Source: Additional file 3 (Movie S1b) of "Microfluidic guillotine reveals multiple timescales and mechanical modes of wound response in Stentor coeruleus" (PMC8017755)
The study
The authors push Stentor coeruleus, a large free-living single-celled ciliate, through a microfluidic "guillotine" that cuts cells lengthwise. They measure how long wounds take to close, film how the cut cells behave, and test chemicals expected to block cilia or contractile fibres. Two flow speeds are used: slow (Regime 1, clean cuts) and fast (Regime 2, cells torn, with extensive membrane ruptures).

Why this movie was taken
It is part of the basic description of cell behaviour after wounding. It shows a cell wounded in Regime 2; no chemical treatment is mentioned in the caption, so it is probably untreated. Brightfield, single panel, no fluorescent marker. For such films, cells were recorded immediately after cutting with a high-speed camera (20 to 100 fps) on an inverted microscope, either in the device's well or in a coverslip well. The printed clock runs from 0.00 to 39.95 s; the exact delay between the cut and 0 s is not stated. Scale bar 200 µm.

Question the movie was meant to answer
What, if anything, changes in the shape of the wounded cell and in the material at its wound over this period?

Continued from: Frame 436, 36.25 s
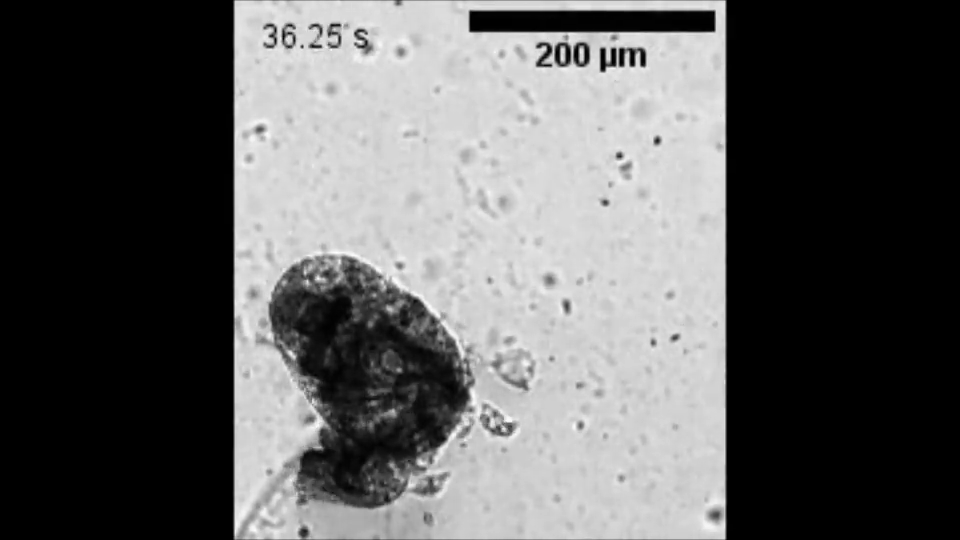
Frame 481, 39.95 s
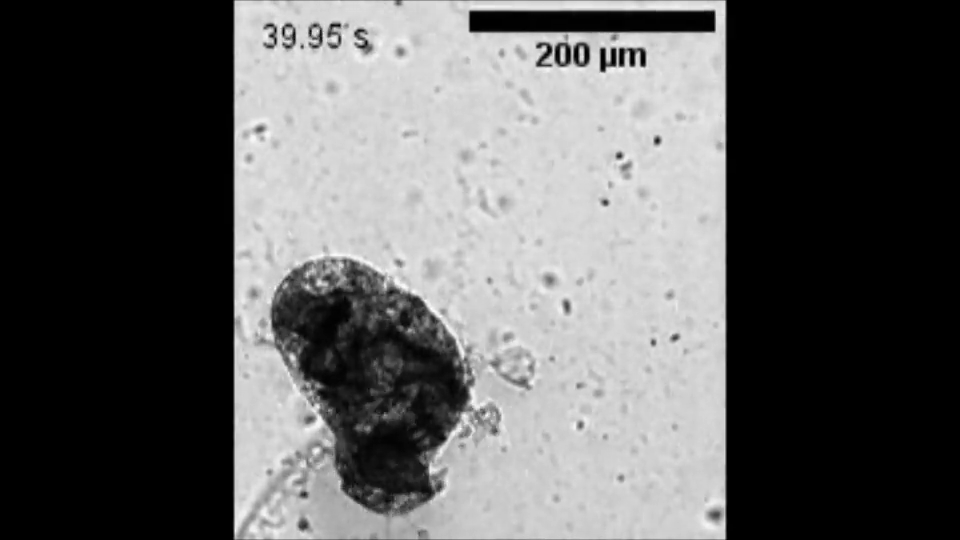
The wounded cell nears the end of its second out-and-back swing. Its dark end moves about 30 µm farther inward, mostly before 38.8 s, and becomes a dark cap in line with the body. The inner notch flattens while the outer one deepens beneath an overhanging corner, much as near 19 s. The return to this posture supports a repeating active bend, driven by uneven myoneme tension or ciliary torque, rather than progressive pinching off. The vacuole holds its place, though it blurs late. Short parallel bars appear in the cortex above the outer notch, possibly ciliary rows or creases turned into view.

The granular flank fragment turns, then after about 39 s becomes a looser vesicle cluster against the margin; it may be breaking up, or merely seen at a new angle. The fragment near the cap tucks against its corner, probably drawn in by the swing or by ciliary flow. The outer clump persists without growth.

The pale lobe sinks only about 2 µm more. Over 40 s its tip has come in by about 77 µm, and only a pale, granular patch about 26 µm deep is left beneath a smooth margin. The cell has thus drawn in most of what was probably exposed cytoplasm, at a steadily falling rate and with no obvious large outflow, but wound closure is never directly visible.

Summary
Stentor is one giant cell whose striped, ciliated cortex combines microtubule bundles with contractile myonemes. After a tearing cut it must keep its cytoplasm, restore membrane and recover its shape. This cell enters the movie folded, with a pale, unstriped, granular lobe about 90 µm long that is probably cytoplasm bulging through the wound. The cell draws the lobe in: the tip travels about 77 µm in 40 s, from 5 µm/s at first to about 0.5 µm/s at the end, half of it by about 9 s. The lobe rounds up first, then shrinks in area, and merges into a smooth outline by about 25 s. The body shortens from about 290 to 220 µm, mostly before 15 s, without a visible fast twitch. The opposite, pigmented end swings outward from about 4 s, returns by about 19 s with a transient waist, swings out again from 26 s and is nearly back at 39.95 s. Slow cortical or surface tension probably pulls the lobe in; uneven myoneme tension or ciliary torque probably bends the other end. Neither force is reported directly. The cell's drift is shared with debris and is not swimming.

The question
The movie largely answers it. Both shape and wound material change: the wounded cell retrieves most of its probably exposed cytoplasm (compare 0.00, 7.15, 14.55 and 24.65 s), leaving a pale patch about 26 µm deep at 39.95 s. A round knob on the flank also sinks flush by about 7 s, through withdrawal or turning. Not everything is recovered: the outer clump loses its neck between about 8 and 14 s, stays outside and does not grow, and a nearby fragment persists, ending as a loose cluster. The dark end folds out and in twice without bringing wound edges together. I see no broad outflow after 0 s. Brightfield cannot show membrane continuity, so resealing remains unanswered.

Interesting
1. The pale lobe goes in on one smooth, slowing course (time constant about 16 s), undisturbed by the swings of the other end. This fits relaxing tension more than repeated contractions. I am confident of the withdrawal, less so of how much volume returns, because the lobe also darkens and may thicken. Three-dimensional imaging with labelled cortex and cytoplasm, with and without myoneme inhibition, would test this.

2. Retrieval is not the only outcome. In the companion twisting film from the same study, similar pale material ends up separated from a turning cell. Whether a cell recovers or discards its cytoplasm may depend on how wide its connection to the body is; this is a guess. Comparing neck width with outcome in many cells would test it.

3. The pigmented end repeats its out-and-back swing at roughly 20 s spacing. Active drive by myonemes or cilia is likely; I am moderately confident of local bending but not of a rhythm, with only two cycles. Longer films with cilia or myonemes inhibited separately would help.

4. Fragments beside the flank stay discrete for tens of seconds. They may be cytoplasm enclosed by resealed membrane; my confidence is low to moderate. A membrane dye plus an impermeant dye would show whether fragments and cell are sealed.

